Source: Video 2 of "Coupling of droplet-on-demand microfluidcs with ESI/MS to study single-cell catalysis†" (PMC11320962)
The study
The authors build a glass-chip system that makes a few water droplets on demand in oil by pressure pulses, encloses baker's yeast in them, stores them in a capillary, and later measures by mass spectrometry how much of a ketoester (ethyl acetoacetate) the yeast has reduced to an alcohol.

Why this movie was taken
It is the microscopic inspection of standing droplets, done so that the cells in each can be counted and matched to its later signal. Aqueous droplets (about 1–5 nL) lie in oil inside a transparent HPFA capillary (inner diameter 100 µm). They contain commercial baker's yeast in 10 mM ammonium acetate with 0.6 mM glucose, plus reactant and internal standard. No genetic modification or fluorescent marker is described; colours are not reporters. Three droplets are shown one after another, labelled "1. Droplet" to "3. Droplet"; more than one focal plane may be viewed. No clock or scale bar is visible in the frames supplied, and the frame interval is not stated.

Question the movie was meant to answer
How many yeast cells can be seen in each droplet, and where in the droplet are they?

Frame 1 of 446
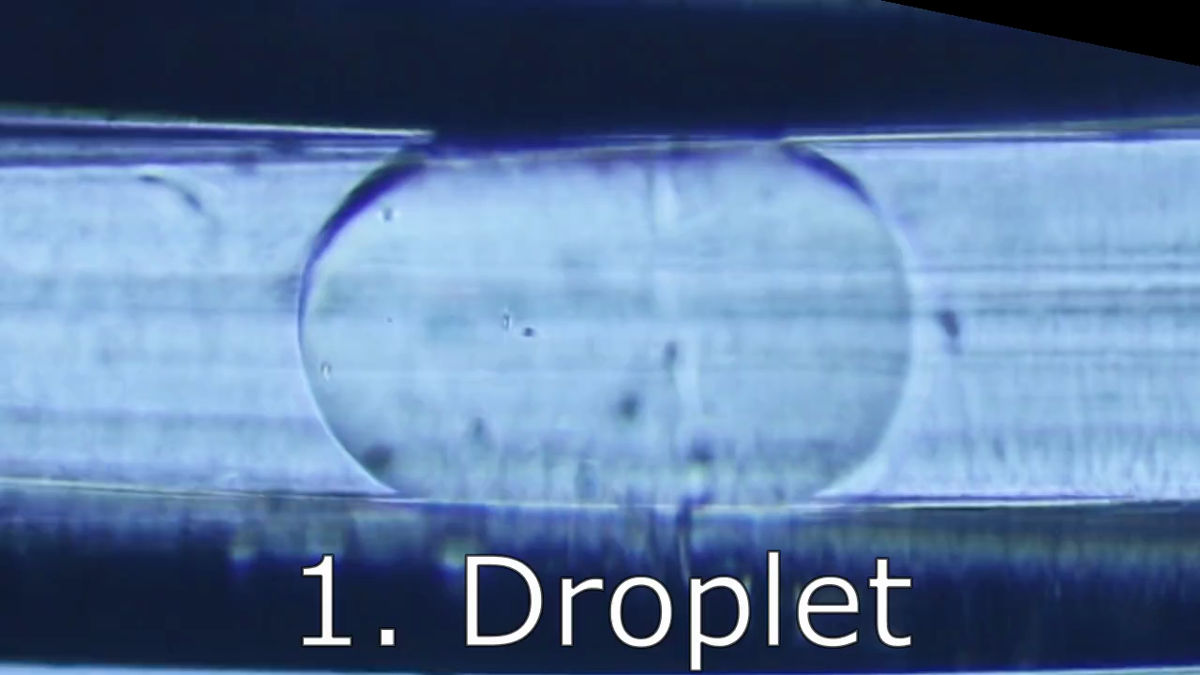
Each droplet is a sealed reaction vessel in which a few baker's yeast cells act as whole-cell catalysts. From other work, ethyl acetoacetate enters yeast, where NADPH-dependent reductases convert it mainly to ethyl (S)-3-hydroxybutyrate; metabolism of the supplied glucose helps regenerate the NADPH. The product can leave the cell, and the surrounding oil should keep most of it in the droplet until mass spectrometry. Cell number therefore matters, because the product signal should depend on how many active cells share that volume.

Droplet 1 now spans the capillary as a plug with rounded ends, its oil interface intact. Taking the 100 µm bore as a scale, and assuming the curved wall does not magnify it, the plug is roughly 170 µm long and holds about 1 nL. About four small, sharply focused bodies are candidate yeast: one near the upper part of the left cap, one beside the left interface, and a close pair left of centre. They measure roughly 3–4 µm, reasonable for yeast. The pair could be a budding cell or two neighbours; a fainter speck nearby is too small to assign.

The blurred dark spots toward the lower wall may be cells at another depth or marks on the capillary, since a similar spot lies outside the droplet. The count is therefore provisional, and this view cannot show viability or catalysis.

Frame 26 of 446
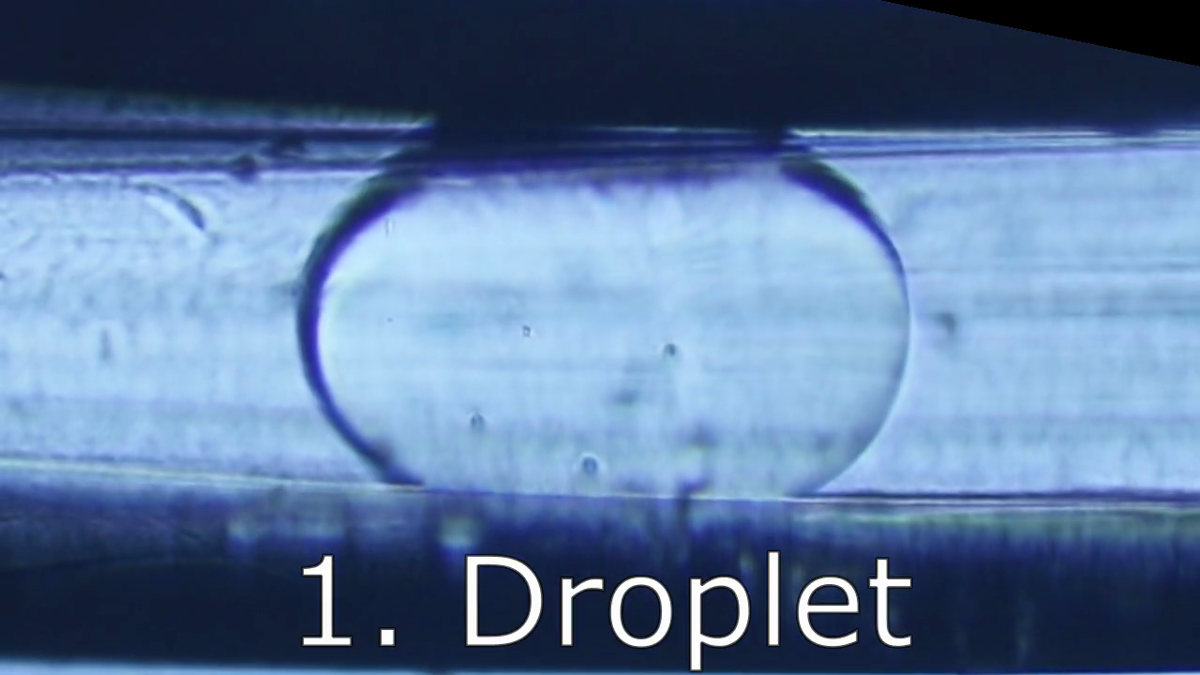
The yeast stay put in this standing droplet while the focal plane moves through it, so what changes is which cells can be seen. Baker's yeast has no flagella, and the small apparent shifts all point toward the capillary axis: the cap cell moves down by about 3 µm and the two candidates toward the lower wall move up by about 2–4 µm. The droplet's outline narrows by a similar or larger amount, so bending of light in the curved capillary explains this better than movement. The cells may have settled or be held near the droplet boundary; suspended cells drifting very slowly remain possible.

The candidates in the left cap and at the left interface fade, while three others sharpen in place: one near the centre, one below the former pair and one close to the lower wall. The last two look rounded and roughly 4–5 µm across, good matches for yeast. The left member of the pair blurs well before its neighbour, so two bodies at different depths now seem likelier than a budding cell.

Some of the earlier lower blurs were therefore probably cells, not capillary marks. The tiny speck stays equally sharp throughout, suggesting dirt in the optics. Combining depths gives about seven candidates, still provisional.

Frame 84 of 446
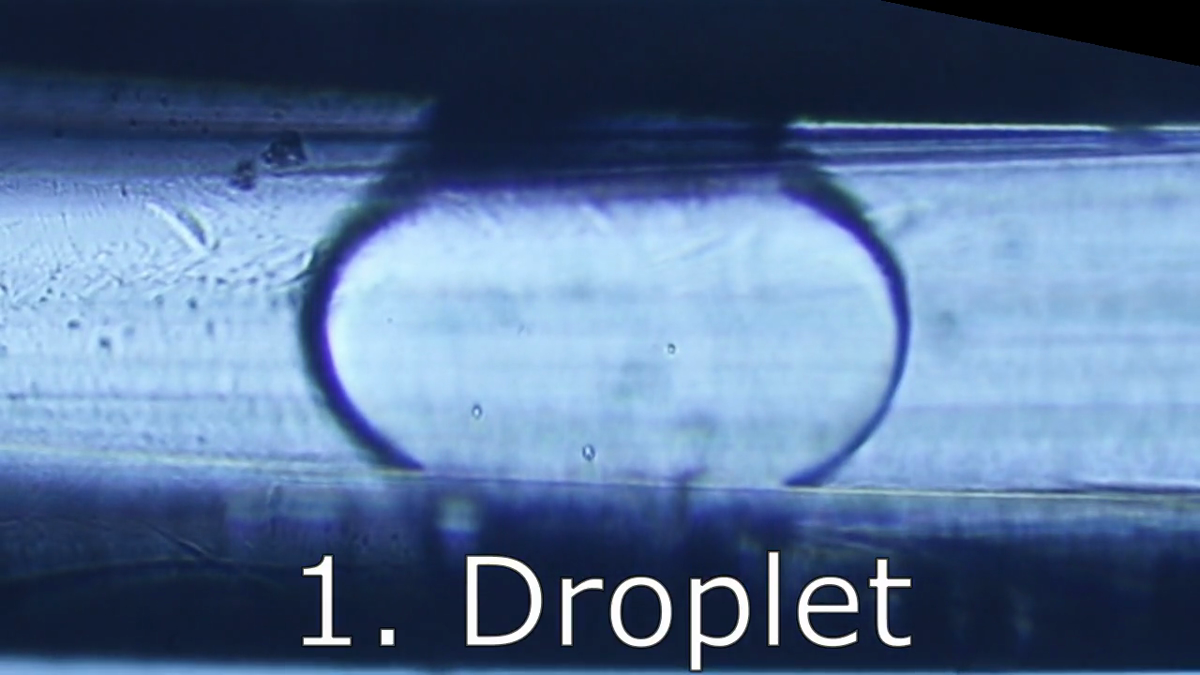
The yeast appear to be resting rather than moving. Once focusing stops, about halfway through this interval, the three sharp candidates show no drift or visible jitter. Yeast are denser than water (about 1.095 g/mL; PMC10456911), so a 4–5 µm cell should sink at roughly 1 µm per second and cross this bore in a minute or two. Cells left longer than that would probably rest on the oil-water boundary near the capillary wall, but the elapsed time is unknown. While focus was moving, the two lower candidates shifted by about 3 µm, but the wall's edge shifted with them, so refraction explains this better than cell movement.

Those two now resolve as compact ovals of about 3–5 µm with bright centres and dark rims, as expected of refractile yeast. Neither shows a clear bud, and the curved capillary may exaggerate their elongation. The remaining member of the earlier pair fades out, and no new candidate appears, leaving the combined count near seven.

Similar-sized dots sharpen outside the droplet too, so some candidates, especially the small central one, could still be wall marks.

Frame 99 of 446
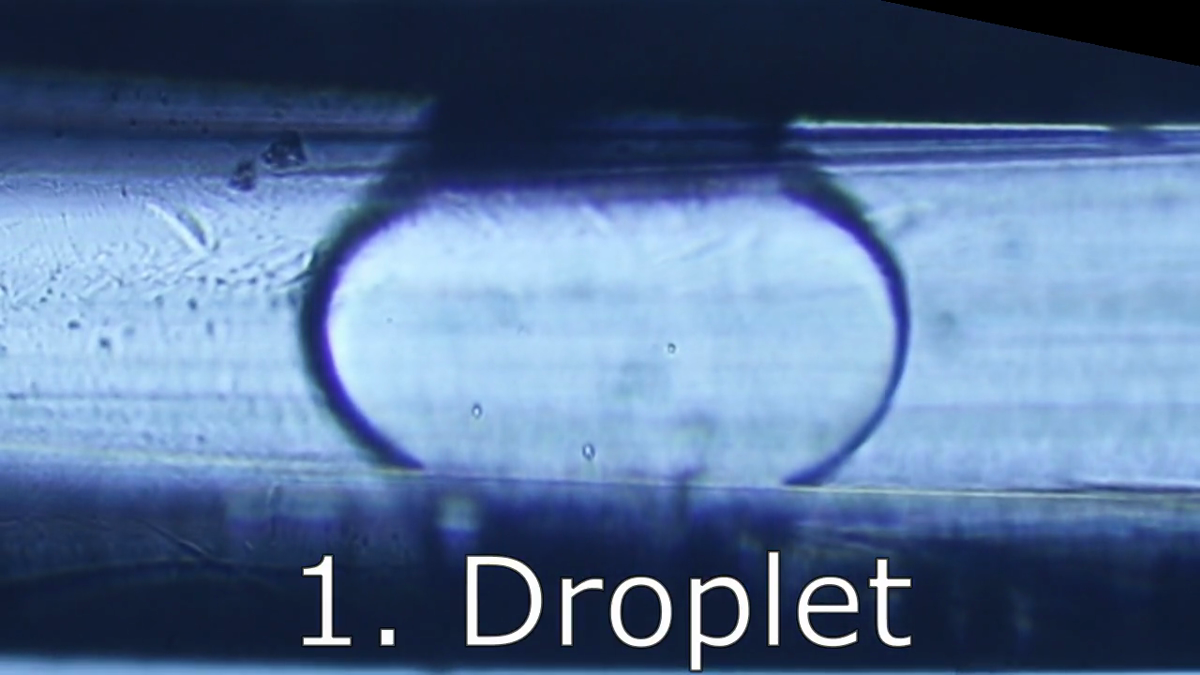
The yeast did not visibly move or change over these 15 frames. With focus steady until a very slight shift in the last few frames, the two refractile ovals near the lower wall and the smaller central body hold their positions relative to the droplet's ends, as resting cells would. This adds only modest support for settling. Brownian motion of a 4 µm cell is slight over a short time, and the frame interval is unknown.

No bud appears or grows, but budding normally takes an hour or more, so this says nothing about viability. Ketoester reduction could be under way inside these cells without altering their appearance, which is why the product must be read by mass spectrometry. The droplet's intact oil boundary keeps the cells together, and the provisional count of about seven stands.

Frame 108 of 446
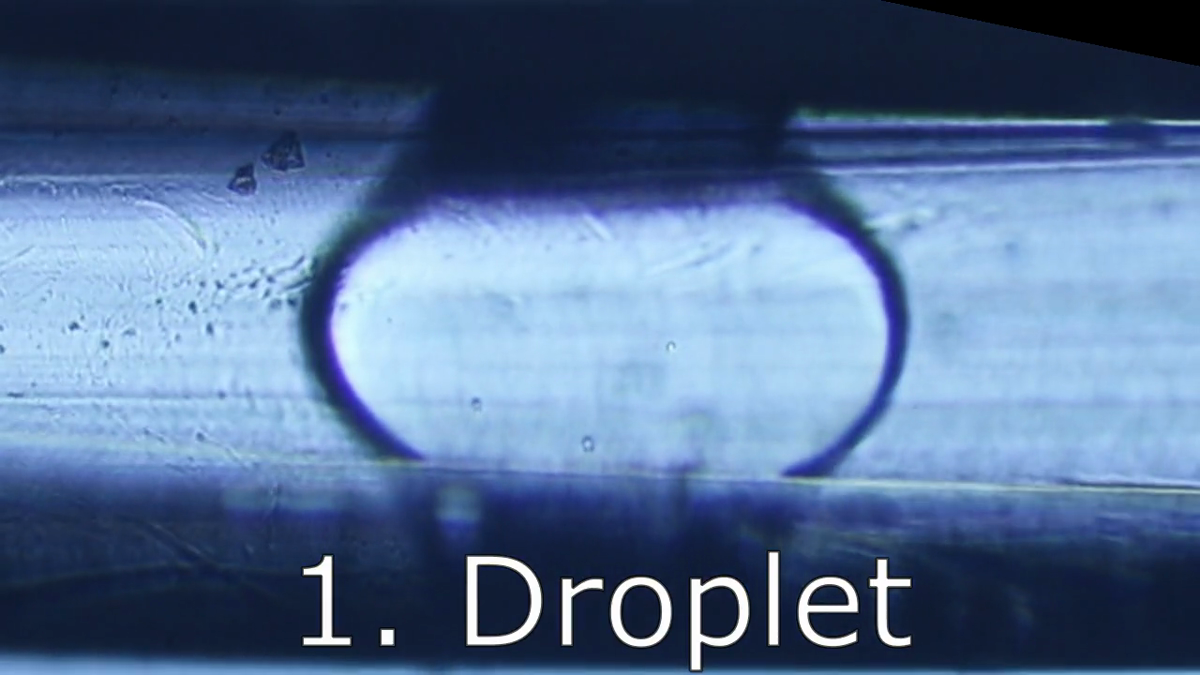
The yeast again show no movement of their own; the focal plane has resumed its sweep, and the cells respond only optically. The two refractile ovals rise gradually by about 2–3 µm, but the droplet's lower edge rises with them by about 2 µm while its upper edge comes down, and the central body, near the capillary axis, stays put. Refraction in the curved capillary fits this pattern better than swimming, which yeast cannot do, or sinking.

Both ovals now look smaller and rounder, and the left one has lost its bright centre. This supports the view that their elongation was partly optical, so it should not be read as bud growth.

Dots outside the droplet sharpen while the three bodies remain visible, so these bodies probably lie fairly close to the capillary wall. That fits cells resting at the oil boundary, but also leaves wall marks possible, especially for the central body. No convincing new cell appears, so the provisional count stays near seven.

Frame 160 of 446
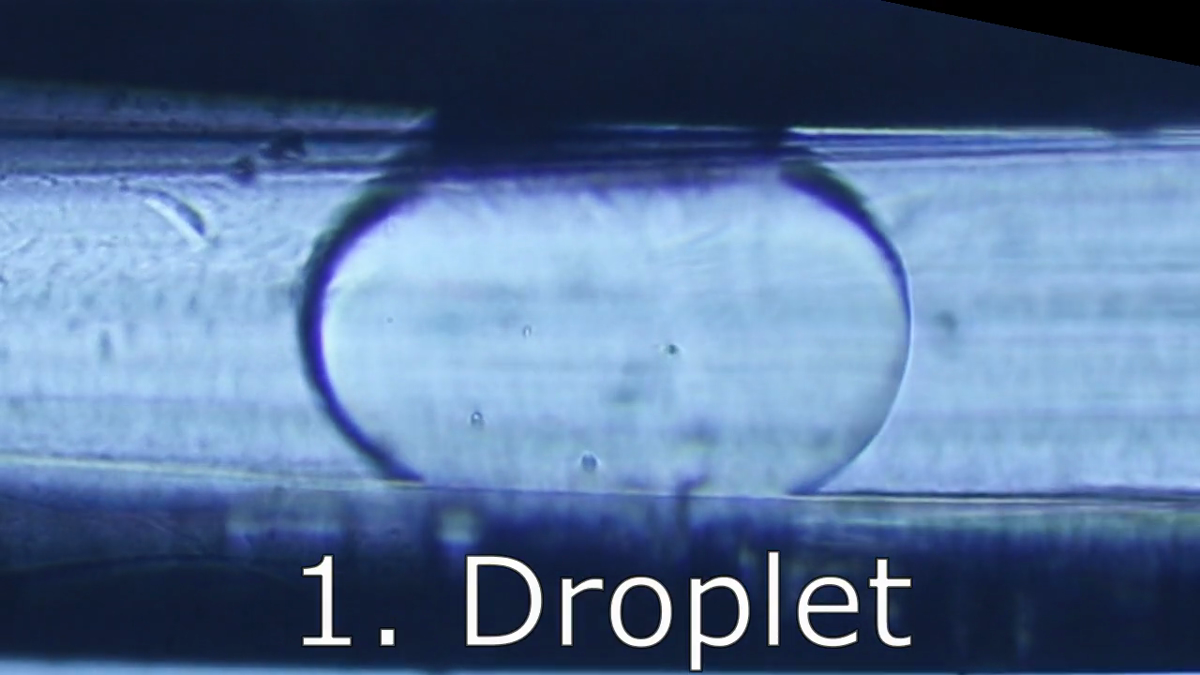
The yeast are still resting in place: the focal plane pauses, then sweeps back the other way, and the cells' apparent shift reverses with it. The two lower ovals barely move at first, then descend by about 5–6 µm, matching the droplet's lower edge, while the body near the axis shifts by only about 1 µm. Sinking cells would not follow the wall's edge so closely, so refraction remains the better explanation.

A small body left of centre reappears where the longer-lasting member of the earlier pair was lost. Its return to the same place suggests one stationary cell at a distinct depth, not a new arrival, so the count stays near seven.

Scratches and dots outside the droplet blur while these four bodies remain visible. This weakens the wall-mark explanation and favours cells inside the droplet, although oil and water refract differently, so depths are not strictly comparable. The right oval's darkening looks like defocus, and does not indicate cell death or budding.

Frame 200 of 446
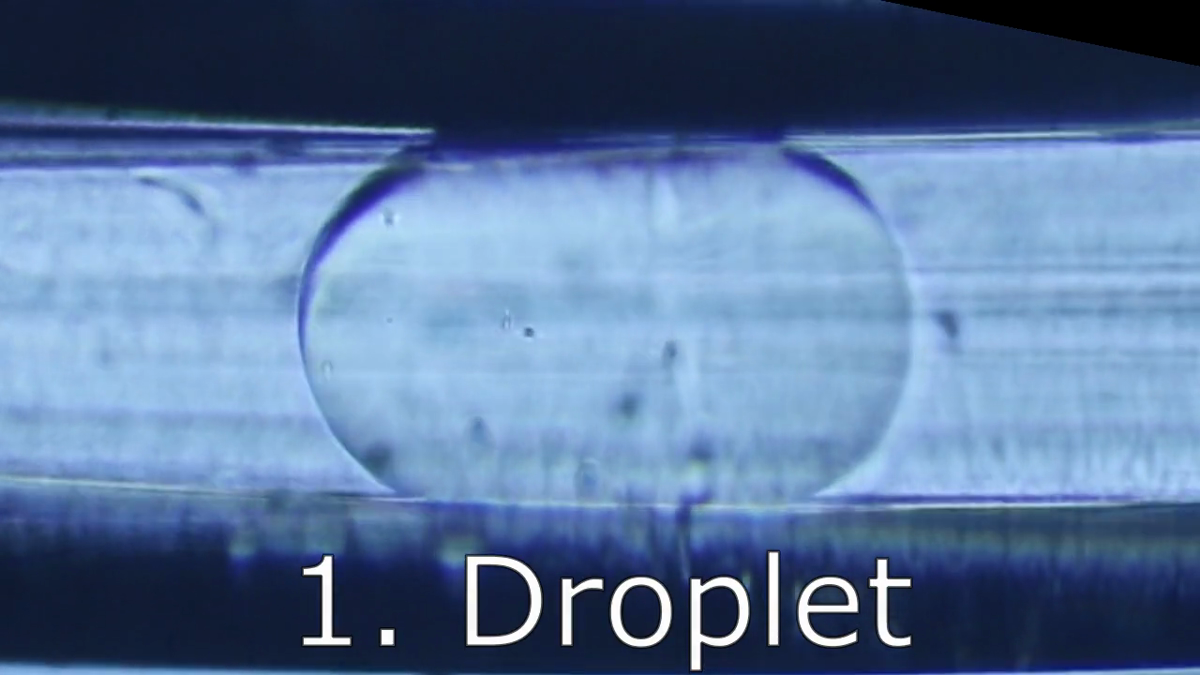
The yeast still show no movement of their own, and the returning focal plane now reveals cells last seen early on. The bodies in the left cap, beside the left interface and left of centre reappear close to their original places, mostly late in the interval, so these are probably the same cells rather than arrivals. With the three lower and central candidates blurring, all seven are visible at once.

The cap cell shifts upward slightly while the two ovals shift downward, each toward its nearer wall. Sinking would carry them all the same way, so refraction fits better.

Settling onto one common floor now looks too simple an explanation for the stillness, because cells near the axis focus at different depths. Some may be suspended or held at the oil boundary, although the droplet's ends also focus separately, so a tilted capillary could contribute. Additional dark blurs never sharpened and remain uncounted.

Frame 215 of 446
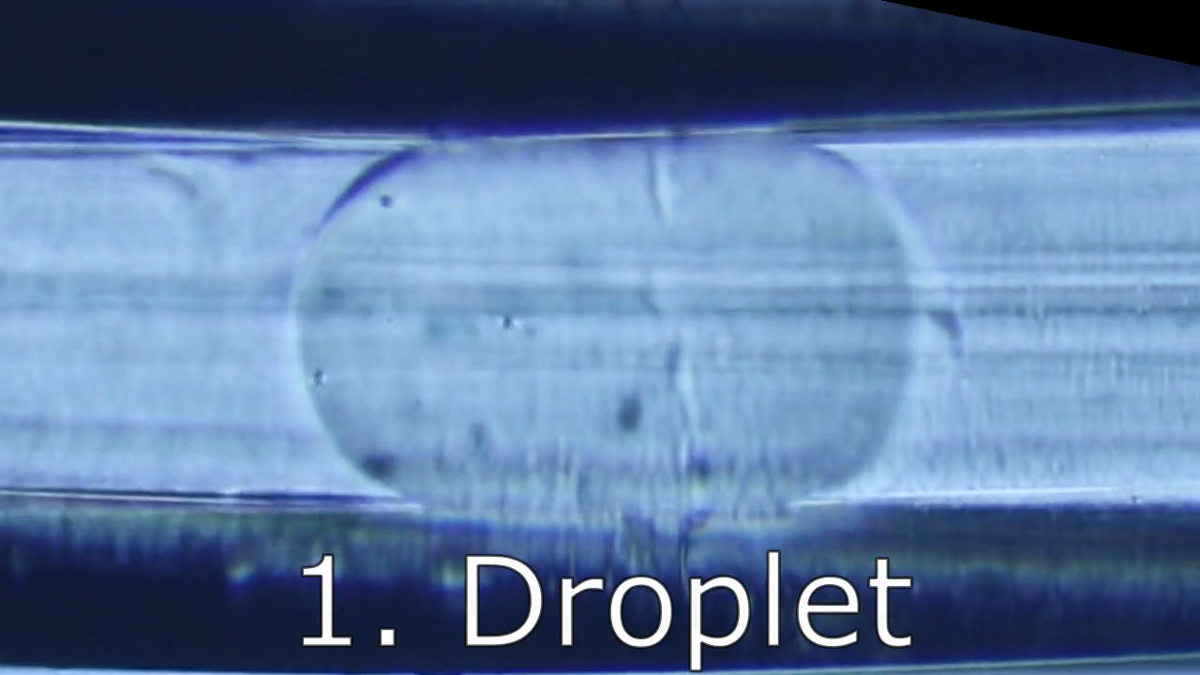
The yeast remain in place as the focal plane moves on, and it now reaches the group seen at the start. The cells in the left cap, beside the left interface and left of centre turn from pale-centred to compact and dark, an optical change rather than a physiological one. The left member of the close pair sharpens as its neighbour fades, about 6 µm away and with no approach between them. This strengthens the case for two bodies at different depths, though a tilted mother and bud cannot be excluded.

The cap cell shifts up by about 4 µm and the interface cell down and outward by about 3 µm, while the droplet's outline spreads the same way. Refraction therefore still fits better than movement.

Wall scratches sharpen with this group, so these cells may lie nearer the opposite wall from the lower ovals, suggesting they have not all settled on one floor. A scratch now overlaps the defocused central candidate, leaving it the least secure of the seven.

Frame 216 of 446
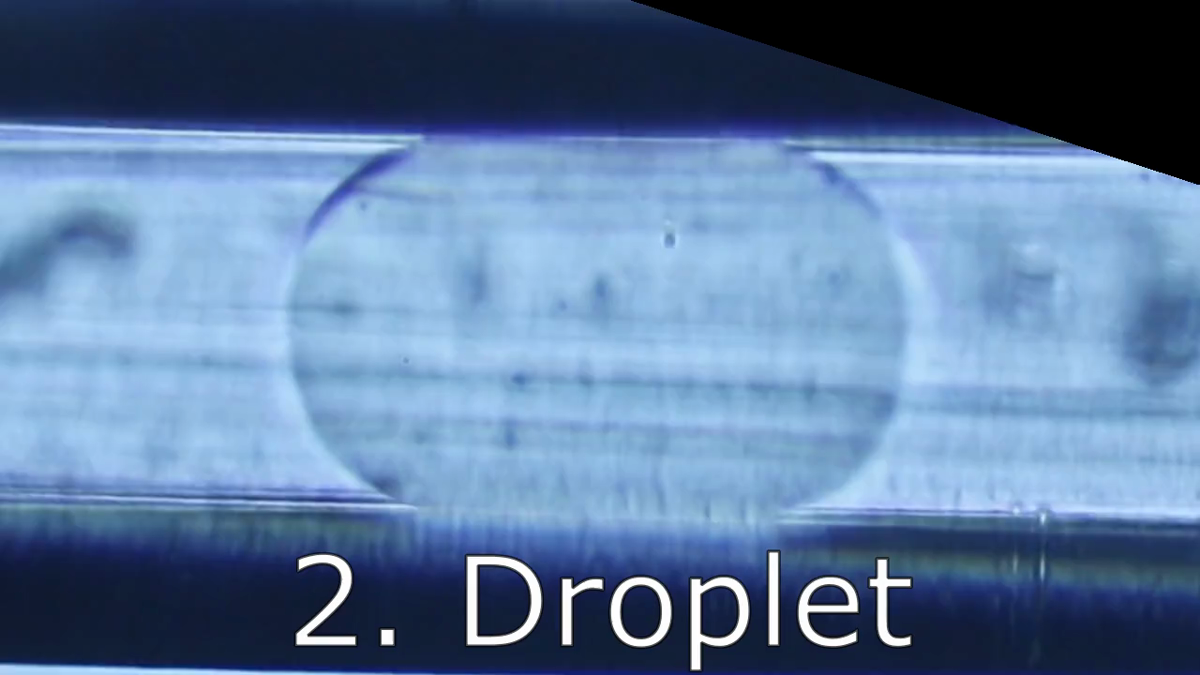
This is a new reaction vessel with a separate set of yeast, because the movie has cut to droplet 2; nothing here continues from droplet 1, whose count stays at about seven. The second droplet is about as long as the first, roughly 170 µm, again near 1 nL, and its oil boundary is intact. With similar volumes, a difference in product between the two should mainly reflect how many active cells each received. From other droplet work, encapsulation is roughly random, so counts vary even from one suspension.

One compact dark body, about 3–4 by 4–5 µm with a faint bright spot just above it, is the best yeast candidate, lying above the droplet's axis. The extra spot could be a bud, a second overlapping cell or lensing by the refractile cell and capillary. Perhaps five to seven darker, defocused spots may be cells at other depths, but some coincide with wall streaks, so one plane cannot settle the count.

A tiny sharp speck like the one in droplet 1 recurs about 12 µm from its earlier place; since the view has been re-aligned between droplets, this still fits dirt in the optics. The large blurs beyond the droplet's ends are too big for single yeast.

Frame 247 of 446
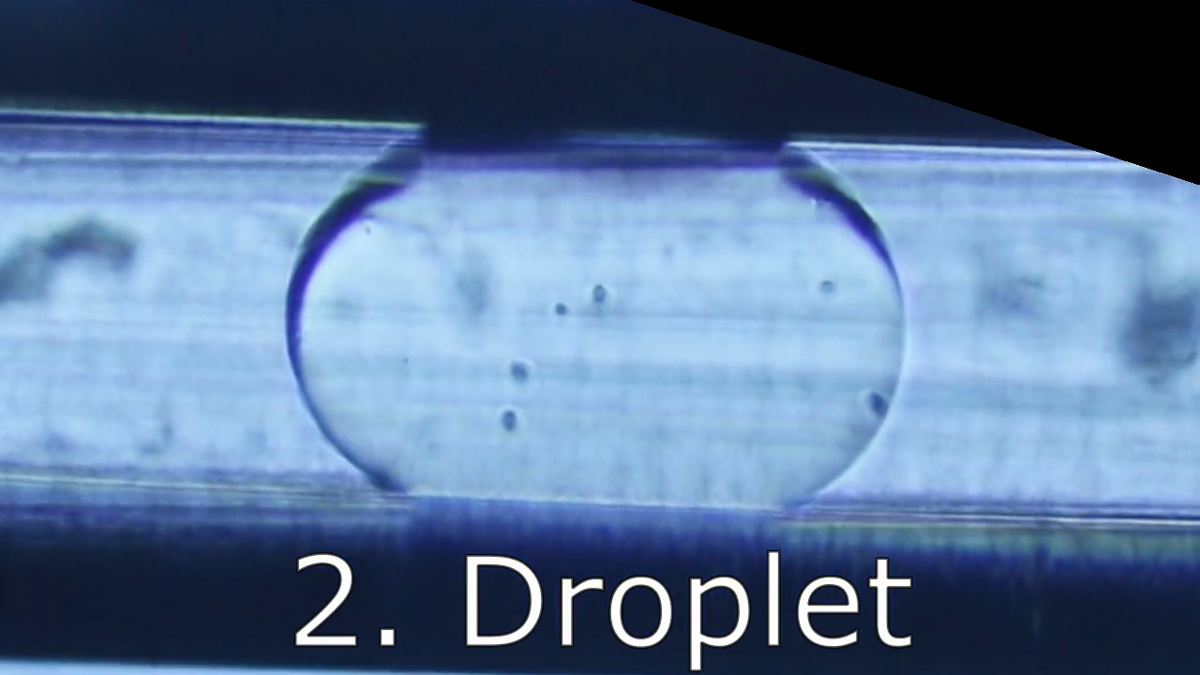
The yeast in droplet 2 are stationary, and a shift in focal plane, mostly within the first ten frames, turns vague spots into recognisable cells. Six compact bodies, about 3–6 µm across, now stand out: two near the axis, two below them toward the lower wall, one in the right cap and one beside the right interface. The near-axis bodies lie about 11 µm apart, so they are separate rather than mother and bud; the smaller could be a small daughter cell or debris. None shows a clear bud.

Bodies above the axis shift down by up to 4 µm while those below shift up, and the droplet's edges narrow with them, as refraction predicts.

Wall streaks blur as these bodies sharpen, favouring cells inside the droplet. The elongated body I called the best candidate fades to a faint spot, so its shape was probably partly optical. Including it, the provisional count is about seven; tiny specks in the upper caps and a large, persistent blur remain uncounted.

